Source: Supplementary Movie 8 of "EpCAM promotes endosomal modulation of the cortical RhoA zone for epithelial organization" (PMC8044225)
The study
The authors deplete EpCAM, a transmembrane protein of epithelial cells, from human intestinal Caco2 cells with shRNA. They culture the cells at low density on collagen and examine cell shape, the actin cytoskeleton and RhoA signalling in single cells.

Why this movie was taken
It is the re-expression condition in a set of three, alongside control cells (shNT) and EpCAM-depleted cells (shEPCAM). Here, depleted cells also carry an shRNA-resistant EpCAM-GFP (shEpCAM-R). The single grey channel is AHPH-mCherry, a location probe made from the C-terminal end of anillin that binds GTP-loaded (active) RhoA; brighter signal means more probe at that place. EpCAM-GFP is not shown. Live spinning-disc imaging, one panel, one frame every 5 s for 2 min (the supplement's figure; the methods give 1 s, but the 25 frames fit 5 s). The clock reads min:s, 00:00 to 02:00. Scale bar 10 µm. Whether frames are projections or single planes is not stated.

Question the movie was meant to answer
Where is the active RhoA probe in a depleted cell given EpCAM back, and how, if at all, does its signal change over two minutes?

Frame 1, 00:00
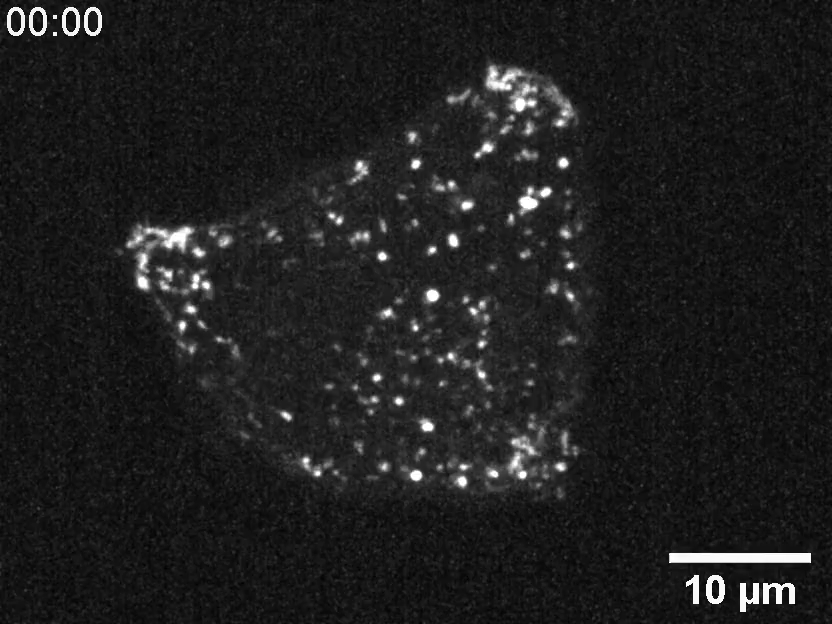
This is a single human intestinal Caco2 cell on collagen, about 30 µm across, with no contacting neighbour visible through the probe. In such a cell RhoA works as a membrane-bound switch: GEFs load it with GTP, and GAPs return it to the inactive state. Active RhoA drives formin-based actin assembly and, through ROCK, myosin-II contraction, so where it is active helps set cell shape and tension. AHPH-mCherry binds RhoA-GTP, although its PH domain may also respond to membrane lipids. The experiment asks where active RhoA sits, and how steadily, once EpCAM is restored to a depleted cell.

At this moment the cell is spread into a rough triangle, and the probe is split between its periphery and many separate puncta. It gathers most densely at two corners, as short, bent ribbons and clusters along the rim, and more loosely at the third. The edges between corners carry only scattered spots or a faint outline, rather than a continuous cortical band. Discrete puncta of varied brightness lie throughout the body; they could be RhoA on endosomes or other vesicles, or small patches on the plasma membrane, which this channel alone cannot separate. One frame cannot show whether either pool is stable, moving or exchanging.

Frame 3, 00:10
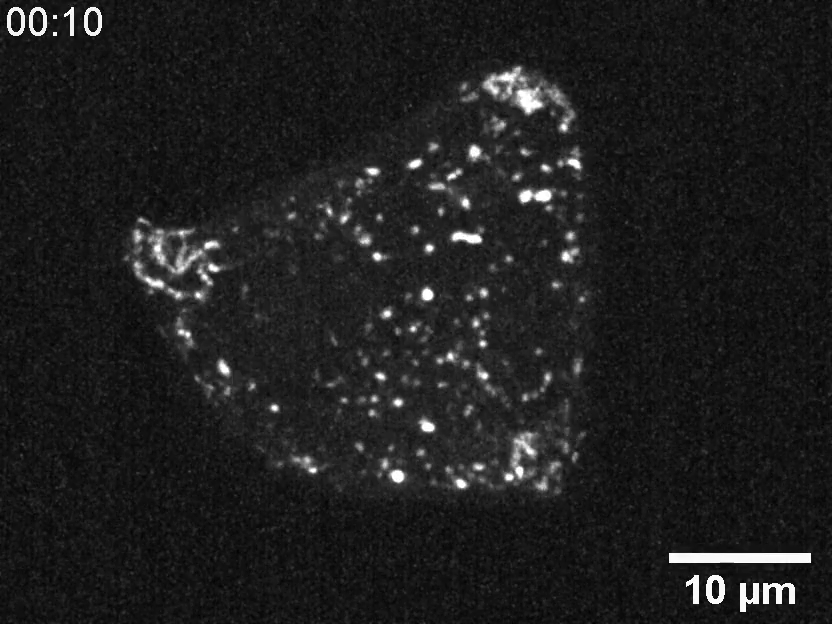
Within ten seconds the cell keeps its active-RhoA probe at the same three corners but rebuilds the pattern inside them, so the location is stable while the structure turns over. At the sharp side corner, clusters and a ribbon along the rim give way to curved, branching ribbons enclosing a small area. At the upper corner the ribbons condense into a denser patch. The cell outline barely moves, so this is local remodelling, not spreading or retraction. Rapid GEF/GAP cycling of RhoA could produce it, but so could ruffling or folding membrane that stacks the probe; the curved ribbons make folding plausible.

The puncta behave differently from one another. A bright central one and another nearer the base stay almost fixed, while one along the base shifts about 1 µm and another lengthens into a short rod. Two close puncta appear to touch, then separate again. Such movement fits vesicles or tubules better than fixed membrane patches, at least for the mobile ones, but does not prove it.

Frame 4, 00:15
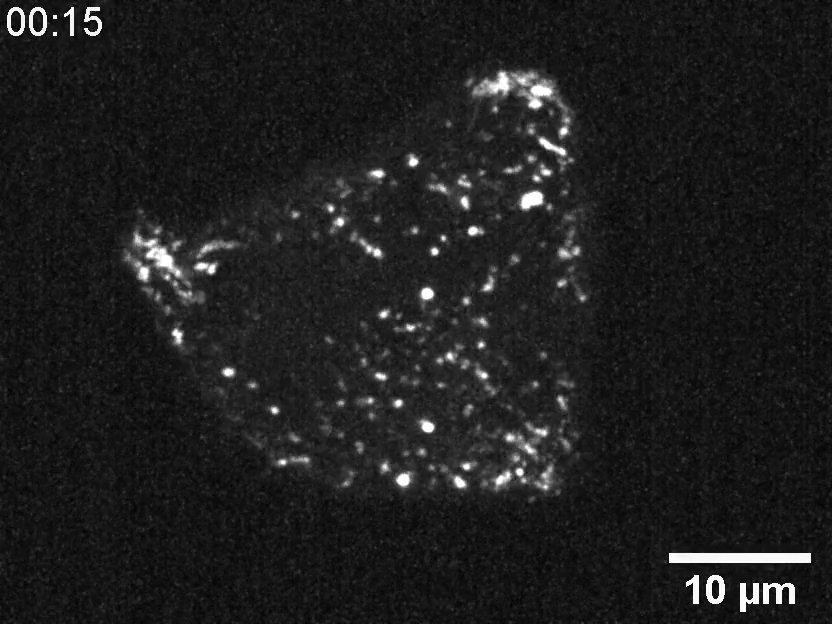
The cell keeps its active-RhoA probe at the same three corners, but at the side and upper corners the structures last only seconds. At the side corner, the branched ribbons have given way to a compact cluster along the rim, with short ribbons left just inside. At the upper corner the dense patch has gone, and the probe lies in a band along the edge. The third corner gains small clusters but keeps part of the bent ribbon just inside it, so turnover is slower there. Micron-scale rearrangement in 5 s with little movement of the outline suits moving membrane folds or ruffles, though local RhoA switching could add to it or even account for it.

Inside the cell, the two close puncta now form one elongated body, through fusion, docking or simple overlap. The 2 µm rod near them is gone, leaving a round punctum close by, while another rod appears below the upper corner. Such rapid shape change strengthens the case for tubular, mobile endosomes, although focus changes could contribute. The bright central punctum still barely moves, so perhaps it is tethered.

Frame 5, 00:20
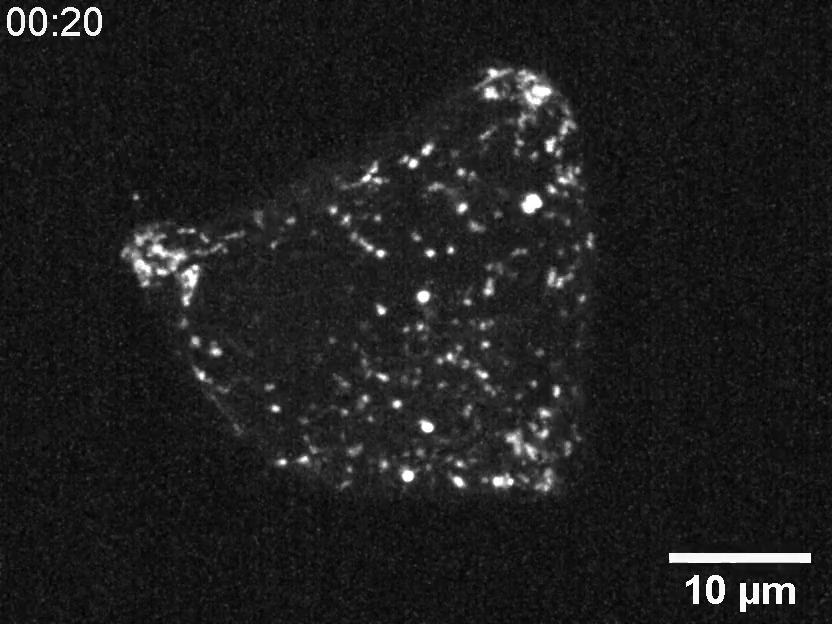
The cell still concentrates its active-RhoA probe at the same corners while the structures within them keep turning over. At the side corner, the compact rim cluster has opened into a mesh of curved ribbons, with a small loop just below it. At the upper corner, the edge band has broken into separate clusters and a thin straight line. Closed loops and thin lines again suit folded or ruffling membrane, which would raise the probe locally without more RhoA-GTP; rapid RhoA cycling remains possible.

Inside, the joined pair of puncta has become more compact but keeps a lobed outline, so close docking fits as well as fusion. The rod below the upper corner has gone after one frame, while a punctum near the upper edge has given way to a branched shape, probably a tubulating endosome or a small surface fold. By contrast, the bright central punctum and a short chain of spots nearby barely move, so the internal pool mixes persistent and short-lived structures.

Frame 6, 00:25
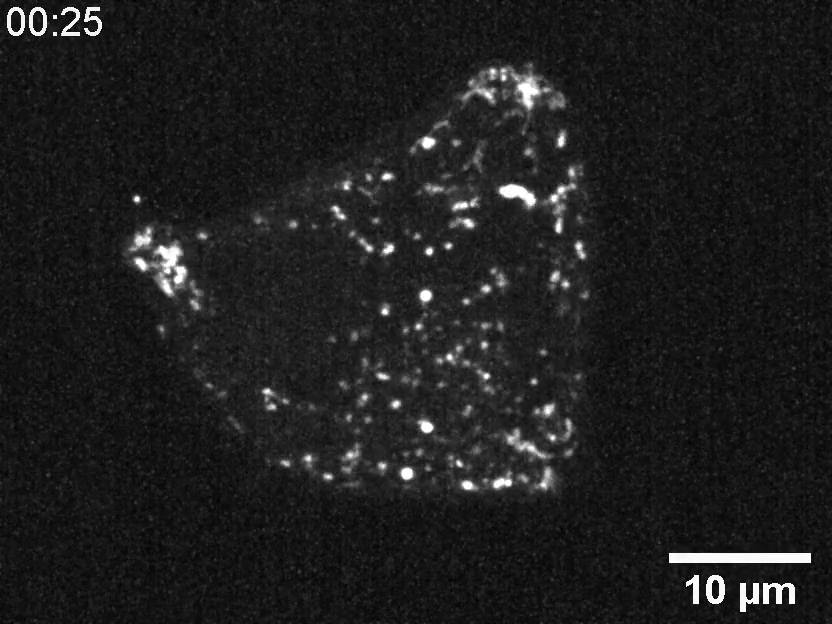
The cell's large internal body, formed earlier from two close puncta, now stretches from a compact, lobed shape of about 1.4 µm into a smooth, bent rod of about 2.5 µm. One continuous, deformable membrane compartment would look like this, but so would two docked bodies sliding along each other, because the rod is too bright for a waist to show. Motors pulling on it along microtubules could stretch it, as known for endosomes, though a tubule tipping into the focal plane would look similar. The bright central punctum and the nearby chain stay in place, so the whole cytoplasm is not shifting.

At the side corner, the mesh and loop have collapsed into compact clusters along the rim, and several spots along the adjoining lower edge have faded or gone. The third corner gains a hook and a longer, wavy ribbon, while the upper corner forms a dense patch with fine lines running inward. The corners change differently while the outline holds, which points to local membrane folding or RhoA cycling rather than a cell-wide rise or fall in active RhoA.

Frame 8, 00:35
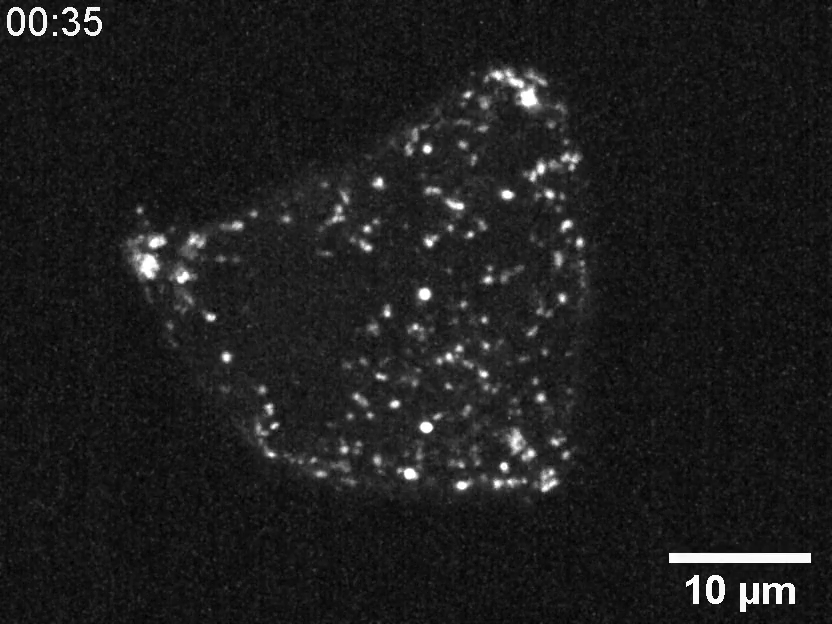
The cell's large internal body comes apart: within 5 s the bent rod is replaced by an oval and a smaller body about 1.5 µm away, and by 00:35 only a compact punctum remains near the original site, with a fainter one closer to the cell edge. Tubule fission would explain this, but so would docked vesicles separating. The central punctum and the bright one near the base still hardly move, suggesting tethering.

At the periphery, the side corner's clusters first spread into short oblique ribbons, then gather into bright clumps at the tip and a second group inside it. Spots reappear along the adjoining lower edge, where a curved beaded line now traces the bend into the base. The third corner loses its hook and its wavy ribbon condenses into clumps, while one bright patch at the upper corner persists throughout. Membrane folding or RhoA cycling could redraw these patterns. The side and upper corners have also begun to lose probe, each holding roughly three quarters of its starting signal while the cell's core keeps over nine tenths, so the drop is more than uniform bleaching.

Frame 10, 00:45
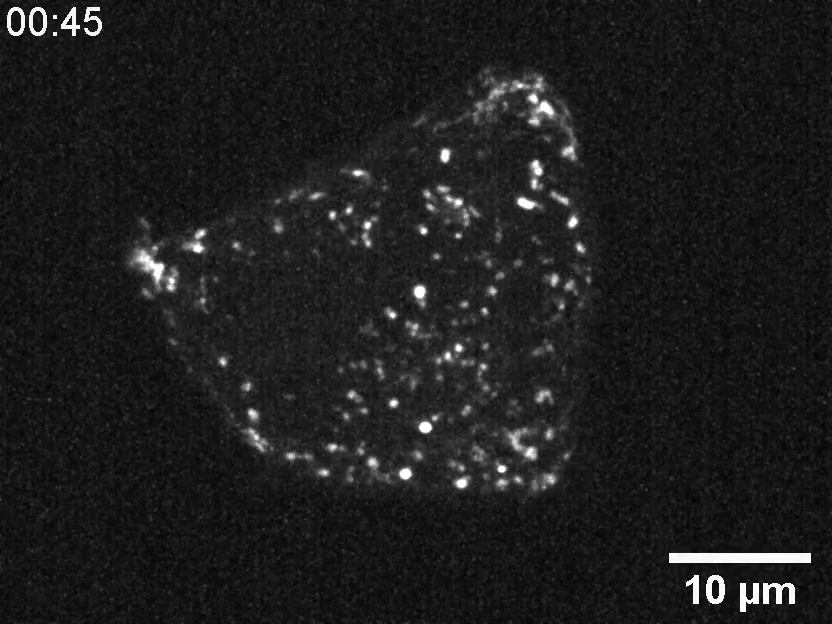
The cell redraws its upper corner over these ten seconds, turning clumped active-RhoA probe into fine lines. The bright patch there first breaks into smaller clusters, then by 00:45 thin curved lines trace both sides of the corner, with fainter signal beyond them and bright clusters just inside. A line set back from the margin suits a membrane ruffle or fold seen edge-on, though RhoA-GTP along a cortical actin bundle could look similar. The side corner does the reverse, its separate clumps packing into one wedge at the tip while the inner group thins. Their patterns change independently, yet each now holds only about two thirds of its starting signal, against nine tenths in the cell's core.

Inside, a bright punctum below the upper corner becomes a close doublet, then a single oval. Brief docking or passing overlap is as likely as fission and refusion. Nearby spots gather into a loose cluster about 3 µm across. The central punctum drifts about 0.4 µm, nearly 1 µm since the start, so it creeps rather than being firmly tethered; the one above the base stays put.

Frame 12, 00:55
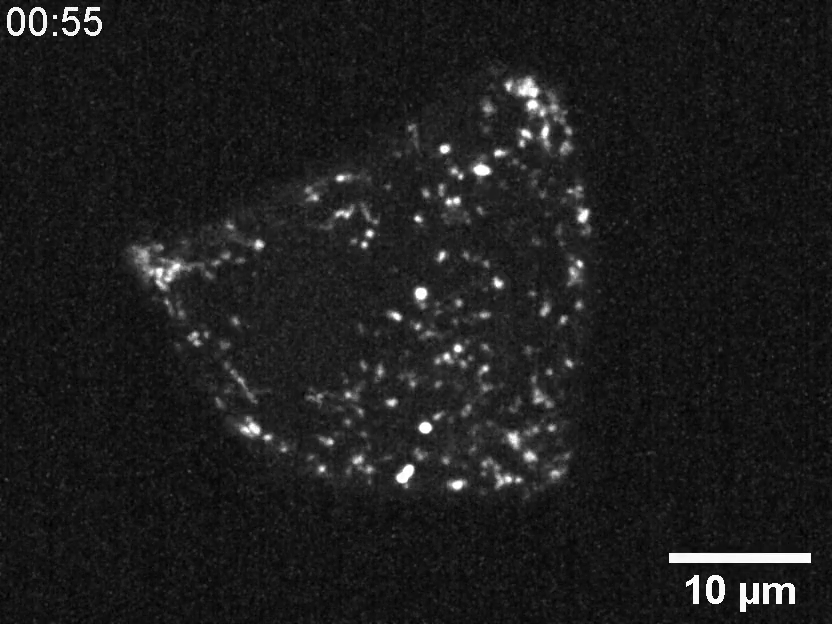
The cell now carries one of its internal bodies over a sustained path, the clearest evidence so far for directed vesicle transport. The bright oval below the upper corner stretches into a rod about 2 µm long, then becomes compact again nearly 4 µm from where it began, farther from the side margin. If it is the same body, it averaged about 0.4 µm/s, a plausible speed for a motor-driven endosome on microtubules. The central and basal puncta stay fixed, so whole-cell drift cannot explain this. The loose cluster nearby tightens and then largely disperses, so it was not a lasting assembly.

At the periphery, the upper corner replaces its fine lines with an arc and then clumps, while the side corner's compact wedge opens into branches running inward. A thin straight line also appears inside the adjoining lower edge. Such quick reversals still favour membrane folding, with local RhoA switching possible. Both corners continue to lose probe, down to about 60% of their starting signal, while the cell's core stays near 90%, so the loss is mainly peripheral.

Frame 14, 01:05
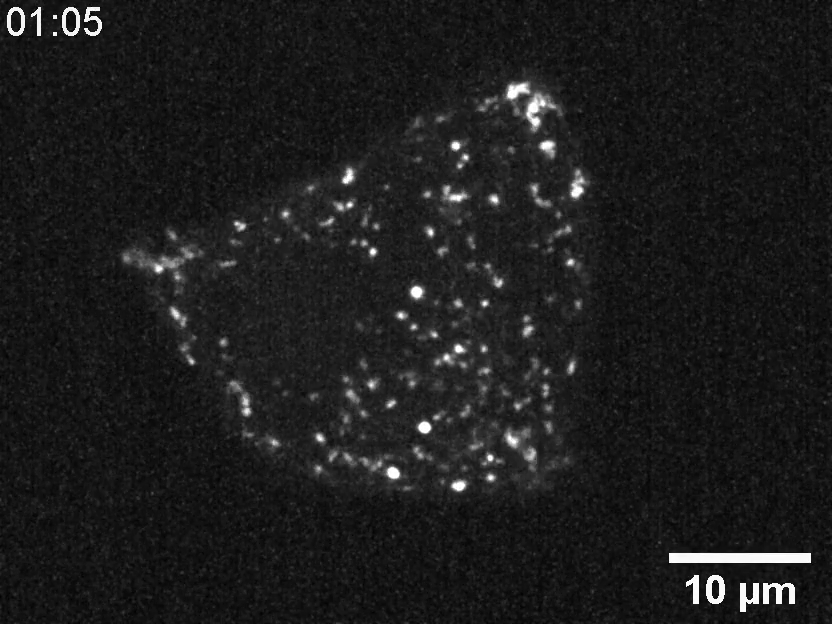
The cell keeps deforming the internal body it was transporting. The bright oval below the upper corner is replaced within 5 s by a thin, bent tubule about 3.5 µm long, then by a small, dimmer punctum at the tubule's far end, about 2 µm farther into the cell. A motor drawing out an endosomal membrane and the tubule then retracting would fit. The weaker end product suggests that membrane or probe was left behind, split off or moved out of focus. The elongated body near the base also rounds up and shifts nearly 1 µm, while its bright neighbours stay almost fixed.

At the periphery, the upper corner packs its clumps into bright, bent ribbons and holds its signal, whereas the side corner loosens into fainter strands and the third corner loses several clusters, each of these two losing about a quarter of its signal in ten seconds. The thin line inside the lower edge fades first, then beaded segments appear along that edge. The cell's core dims by only about 5%, so active RhoA, or the folded membrane that carries the probe, is falling at particular corners rather than pulsing across the cell.

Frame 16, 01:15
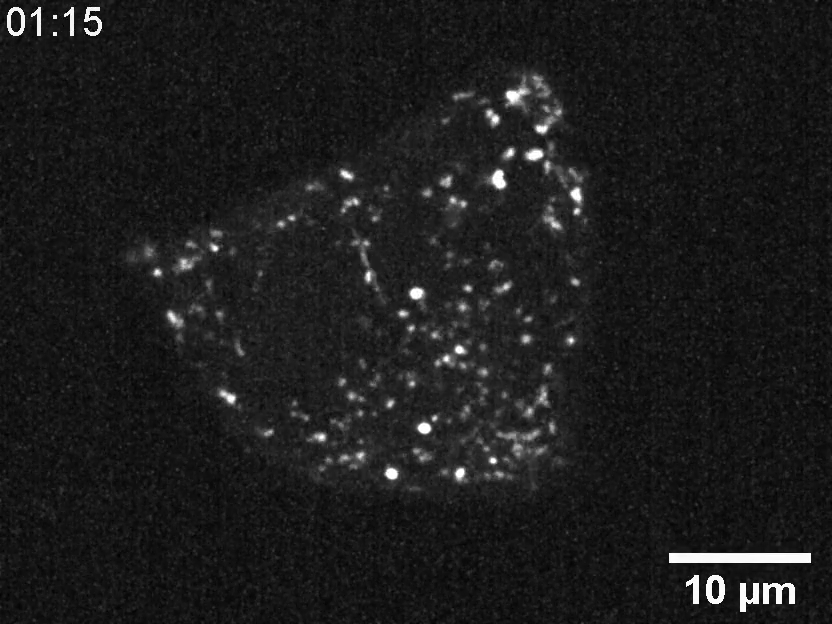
The cell extends a long internal tubule in a new place: between 01:10 and 01:15 a thin, slightly bent line over 5 µm long appears near the slow central punctum, bordering a probe-poor region that may be the nucleus. Its bright bead lies about 1.5 µm from where a compact punctum sat, so a motor may have drawn a tubule from that vesicle. A tubule entering focus, or a fold of surface membrane, remains possible.

Below the upper corner, a bright body about 1.5 µm long appears by 01:10, near an earlier, dimmer punctum, and becomes lobed by 01:15. Vesicle merging or new probe recruitment could explain the gain. The upper corner's dense ribbons meanwhile break into an open arc of clumps, and a branched cluster just below condenses into an oval. Internalisation of folded membrane is conceivable, but no structure is clearly tracked from rim to interior.

The side corner's tip dims to about a third of its starting signal and the lower edge loses most of its beads, while wavy lines form at the third corner. The faint cytosolic outline shows the side corner narrowing too, from about 7 µm across just behind the tip at 00:30 to under 5 µm, so probe loss there accompanies withdrawal of membrane.

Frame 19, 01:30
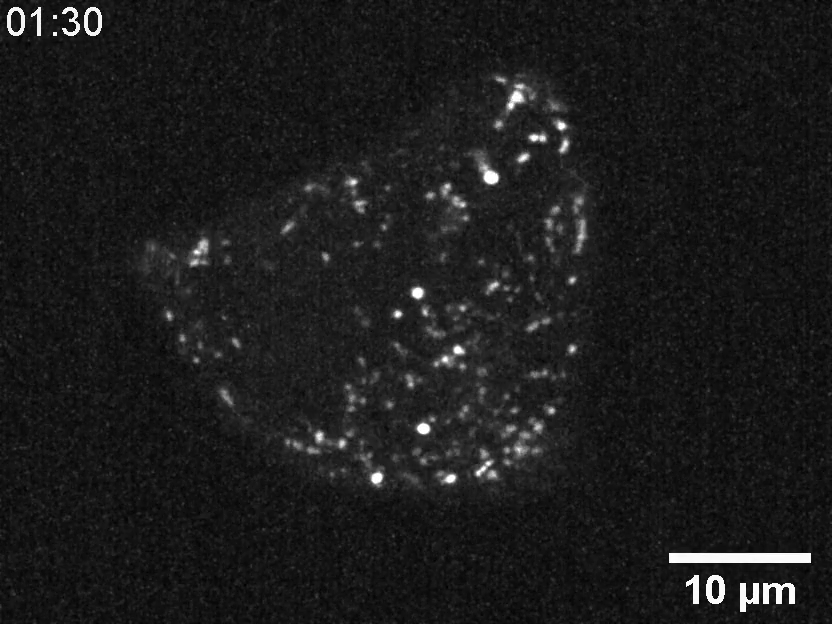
The cell consolidates one of its internal compartments: the lobed body below the upper corner is still irregular at 01:20, becomes round by 01:25, and by 01:30 carries a faint tail nearly 2 µm long on the side facing the margin. Docked vesicles fusing, or one compartment rounding up and then drawing out a tubule, would fit; a dimmer structure passing behind it would too. The long tubule near the central punctum, by contrast, is gone within 5 s, so it was either retracted, broken up or lost from focus.

Two bright puncta along the base each slide about 1 µm the same way, while the central punctum and the one above the base stay put, suggesting local transport or cortical flow.

Along the margin below the upper corner, a lacy patch gives way to two roughly parallel beaded lines about 2 µm apart, again suggesting folded membrane. The side corner regathers probe into a cluster behind a dim, streaked tip, but the gain is only local: it now holds under a third of its starting signal and the upper corner under half. The margin between the upper and third corners keeps most of its own, so active-RhoA probe is being lost from the corners more than from the edge.

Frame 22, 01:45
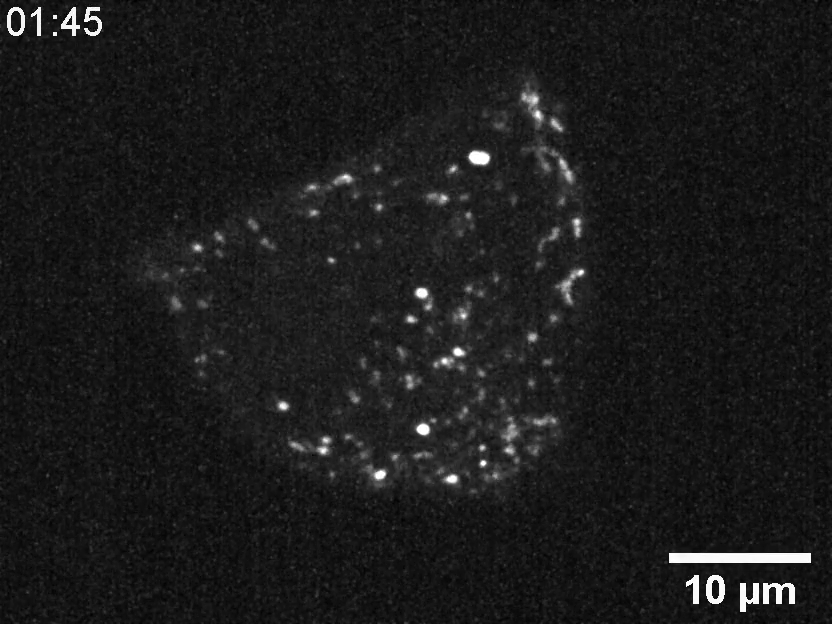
The cell moves its largest internal compartment in one quick step, then holds it. The bright body below the upper corner shifts nearly 2 µm in the first 5 s, to about where its tail had ended, so that tail was probably a tubule into which the compartment was drawn. It then barely moves, and by 01:45 becomes a bright oval about 1.5 µm long, through elongation, docking or fusion. Another bright punctum appears inside the lower edge by 01:35 and persists; it may have come from the streak about 4 µm away or entered focus.

The two basal puncta have nearly stopped, which argues against steady cortical flow as the cause of their earlier slide.

At the periphery, the side corner briefly lines one edge with probe, then fades to haze and scattered spots, at about a quarter of its starting signal. The upper corner's arc compacts into clumps, then opens into beaded lines along the neighbouring margin, where a branched ribbon also forms. The upper corner loses about a quarter of its probe in these 15 s while that margin gains about as large a share, so probe, or the folded membrane carrying it, may have shifted along the edge; separate local changes in RhoA cycling would look the same.

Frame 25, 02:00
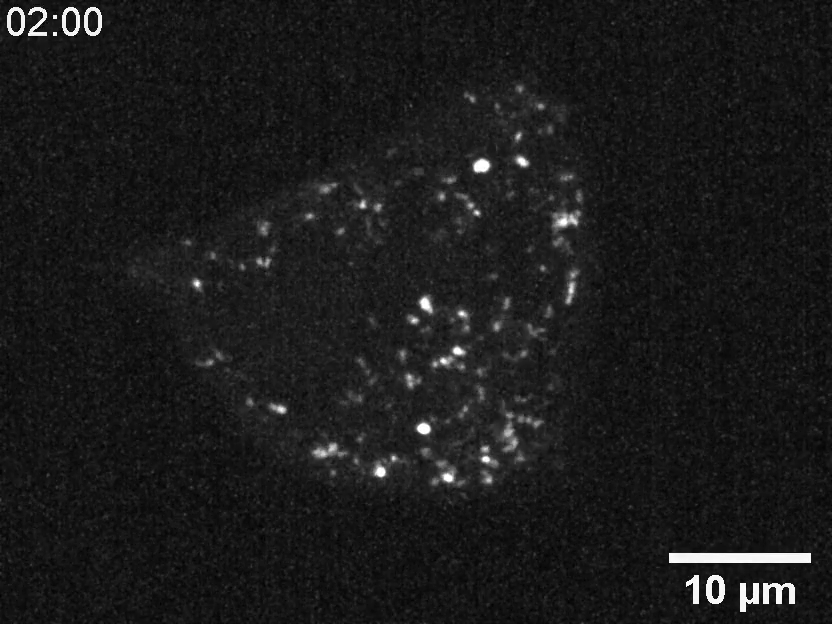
The cell ends the two minutes with its densest peripheral probe shifted away from the upper corner. The ribbons there break into short rods and clusters by 01:50, then into faint wisps and scattered spots, while bright clumps and a short line remain along the margin below. The side corner is mostly haze and isolated spots. On the edge between these corners, a probe-bearing arc about 3 µm across curls into an incomplete loop by 01:50, then flattens and disperses, as a small ruffle or cup might. RhoA cycling could still contribute.

The central punctum moves about 0.8 µm, mostly in one 5 s step, and becomes teardrop-shaped; it may be drawing out a tubule or meeting its dim neighbour. The largest body rounds up at 01:55 and is slightly oblong again at 02:00, while the punctum above the base stays fixed.

By 02:00 the side and upper corners each hold about a fifth of their starting signal and the third about a third, whereas the cell's core keeps about 70% and the margin below the upper corner over 80%. Bleaching can account for the dimming of the core but not for the extra loss at the corners. Active RhoA has therefore probably declined there, or the membrane carrying the probe has flattened, withdrawn or left focus.

